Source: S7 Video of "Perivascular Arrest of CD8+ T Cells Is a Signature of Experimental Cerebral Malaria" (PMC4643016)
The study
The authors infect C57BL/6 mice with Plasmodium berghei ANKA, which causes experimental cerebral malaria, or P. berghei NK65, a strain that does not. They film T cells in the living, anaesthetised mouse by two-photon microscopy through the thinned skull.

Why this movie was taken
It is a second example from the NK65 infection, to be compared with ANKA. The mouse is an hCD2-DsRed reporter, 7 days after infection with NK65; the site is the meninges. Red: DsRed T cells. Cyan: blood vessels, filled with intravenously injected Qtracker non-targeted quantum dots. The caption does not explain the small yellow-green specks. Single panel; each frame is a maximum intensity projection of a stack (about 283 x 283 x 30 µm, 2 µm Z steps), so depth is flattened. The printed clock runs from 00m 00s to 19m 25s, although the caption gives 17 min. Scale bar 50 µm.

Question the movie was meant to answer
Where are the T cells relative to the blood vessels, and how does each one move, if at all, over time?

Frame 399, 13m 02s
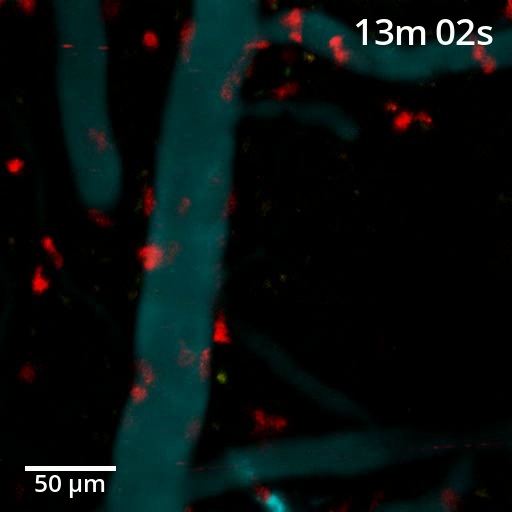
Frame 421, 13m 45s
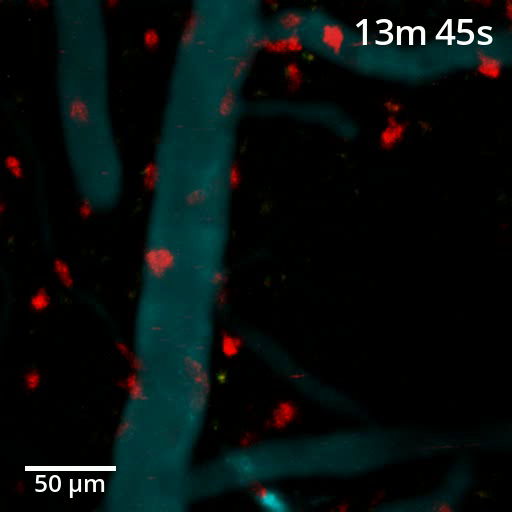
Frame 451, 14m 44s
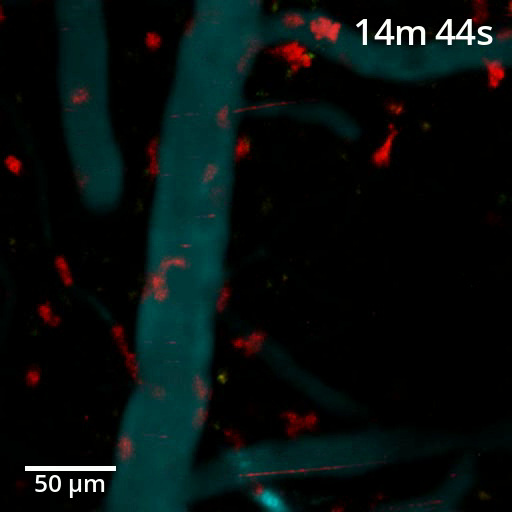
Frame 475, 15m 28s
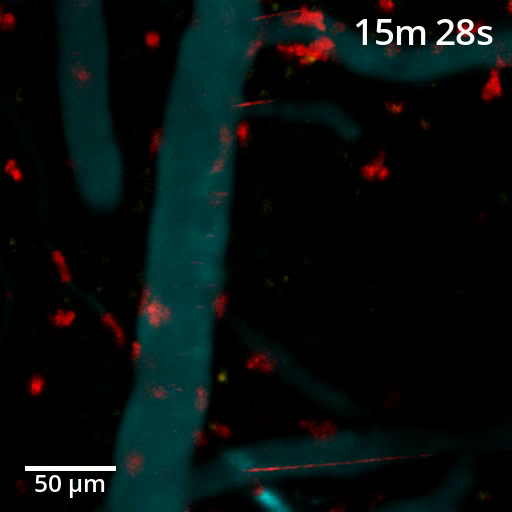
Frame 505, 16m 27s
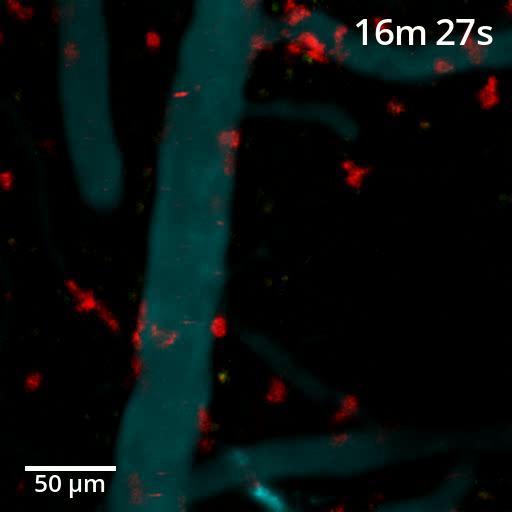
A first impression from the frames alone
T cells use one microvessel in opposite directions and form a file with visible plasma between the cells. Seen: from about 12m 18s one elongated T cell moves along this vessel toward the trunk and then stalls. From 13m 45s other T cells extend from the trunk junction along it the opposite way. At 14m 44s to 15m 28s, and again at 18m 41s, tracer-filled vessel shows in the gaps between cells but not where cells lie. By 16m 27s to 19m 25s they form a nearly continuous file. Inference: the alternating cell and plasma pattern and the sausage shapes suit cells filling a narrow lumen. The hook off the visible vessel at 17m 57s and the opposite directions suit a perivascular track. If the cells are luminal, some must crawl from the trunk into a narrow vessel, perhaps against flow. The movie cannot decide between these.

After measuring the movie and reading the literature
Blood cells plug one tiny vessel both ways
In one malaria-infected mouse, at least three T cells and one unlabelled cell-sized object creep along a single very thin brain-surface vessel, some one way and some the other, and the blood tracer dims or vanishes where each sits, as if it filled the vessel like a cork.

The first reader saw T cells use one thin vessel in opposite directions, form a file, and show plasma only between cells, and said the movie could not tell lumen from perivascular sheath. The movements are real, in one vessel. One elongated T cell comes down at about 17 µm/min and stalls; at least two climb from the trunk junction at about 10 and 14 µm/min. The 'hook' is a separate, roaming T cell that crosses the vessel and returns. Because it overlaps the file, an apparent one-step drop of the upper cell at 16m27s is ambiguous.

No optical slices, wall label or flow direction are available, so location must be inferred. A maximum projection keeps the brightest signal at every depth, so plasma beside a cell should still appear. Under the late file, tracer is 2.18 against 4.18 in the same empty pixels (below in 12/12 time points), equal to a floor of 2.21 under cells on black. The upper cell (13/15) and first lower cell (5/7) show weaker loss. Two T cells that cross the vessel keep signal (6.10 vs 4.20; 4.54 vs 3.32), but a second floor region gave 5.88, probably from a nearby vessel branch, so that control is not secure.

The strongest support was not in the lead. From about 3m55s to 10m20s a dark gap, mostly 9-23 µm long and without red, travels the same vessel at about 15 µm/min, with plasma behind it up to 3.3-fold brighter. As it reaches the dim trunk end, the bright plasma clears within two intervals while the trunk and one other microvessel stay flat. No red floor can make this gap. An unlabelled leukocyte acting as a cork, then flow resuming, would explain it; identity and flow are untested, and a red-cell clump is possible.

Of four other movies, one repeats it: in S5 (ANKA) a T cell climbs a thin vessel with tracer 1.56 against 3.37, a dark stretch follows, and a T cell descends. S6 shows a moving gap but no loss under red; S9 is suggestive; S4 untestable.

I put filling of the lumen by the late file and the gap at about 75%. Pinching from outside and sheath cells remain possible, and drift may add to crawling. The paper presents this movie as perivascular, dynamic T cells and masks out luminal cells. Leukocyte plugging of brain capillaries is known (PMC8833245), as is luminal T-cell crawling in ANKA malaria (PMC5131904). What is left is moving plugs that use one vessel both ways.

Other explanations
1. Perivascular cells in a sheath (about 10%). For: the paper puts about 59% of NK65 T cells perivascularly; the upper cell is off centre and its tracer loss partial. Against: the projection should keep tracer beside them; the hook is a third, roaming cell. For the upper cell and first lower cell alone this rival is stronger than for the late file.
2. Perivascular cells squeezing the lumen shut (about 8%). For: would also empty the projection. Against: needs a second, unlabelled squeeze moving at about 15 µm/min; not excluded without slices.
3. Compression, floor or display clipping exaggerates the loss under red cells (about 5% as the whole account). For: floor measured as 2.21 and 5.88 in two places, weak JPEG test. Against: the void has no red.
4. Within the luminal reading, drift of a stalled column rather than crawling. For: near-common shift at t67-79 and the possible one-step drop. Against as the whole account: 10 vs 4 µm/min for lower and upper cell at t56-66. Not decided.
5. Within the luminal reading, the void is a clump of red or infected cells, not a leukocyte. Not excluded.

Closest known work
Nearest: PMC8833245 (opened, passages): CAR-T neurotoxicity; 11.9% of cortical capillaries plugged by CD45+ leukocytes, some CD3+ T cells. Same: leukocytes plug brain capillaries. Left as new: malaria, moving plugs, opposite directions in one vessel.
PMC5131904 (opened, passages): in ANKA malaria CD8 T cells arrest or slowly crawl on luminal and extravascular vessel surfaces; myeloid cells accumulate in a capillary. Differs: ANKA only in what I read; no lumen-filling file.
PMC4256476 (opened, passages): leukocytes narrow venules in ANKA; complete occlusion of venules or other microvessels not observed, which goes against full plugging being common.
PMC4102563 (opened, passages): monocytes in large venules in ANKA.
PMC5821889 (opened, passages): CD4 T cells crawl in glomerular capillaries at about 9 µm/min; other organ.
PMC8962364, PMC10495839, PMC11537984 (openings only): capillary stalling in other brain settings.

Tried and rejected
The hook as evidence for a perivascular track: rejected, a third T cell passes over. Bright plasma as whole-frame brightness or focus: not supported, trunk and right microvessel stay flat at t41-43, though a far-left thin vessel varies. Flow direction from the bright side of a plug: rejected, ambiguous. JPEG overlay test: too weak. S9 tracer drop (7.0 vs 20.3): not counted, overlay may replace colours. S4: one thin vessel near black, another had signal above baseline under a red cell beside it (4.5 vs 1.0); neither tests the claim. S6: no drop under red (2.8 vs 2.8); its void was detected only in short pieces of 3-13 points, and its rounded T cell probably passes over. S5 void: 11-25 points at three sampled times, fewer or none at others.

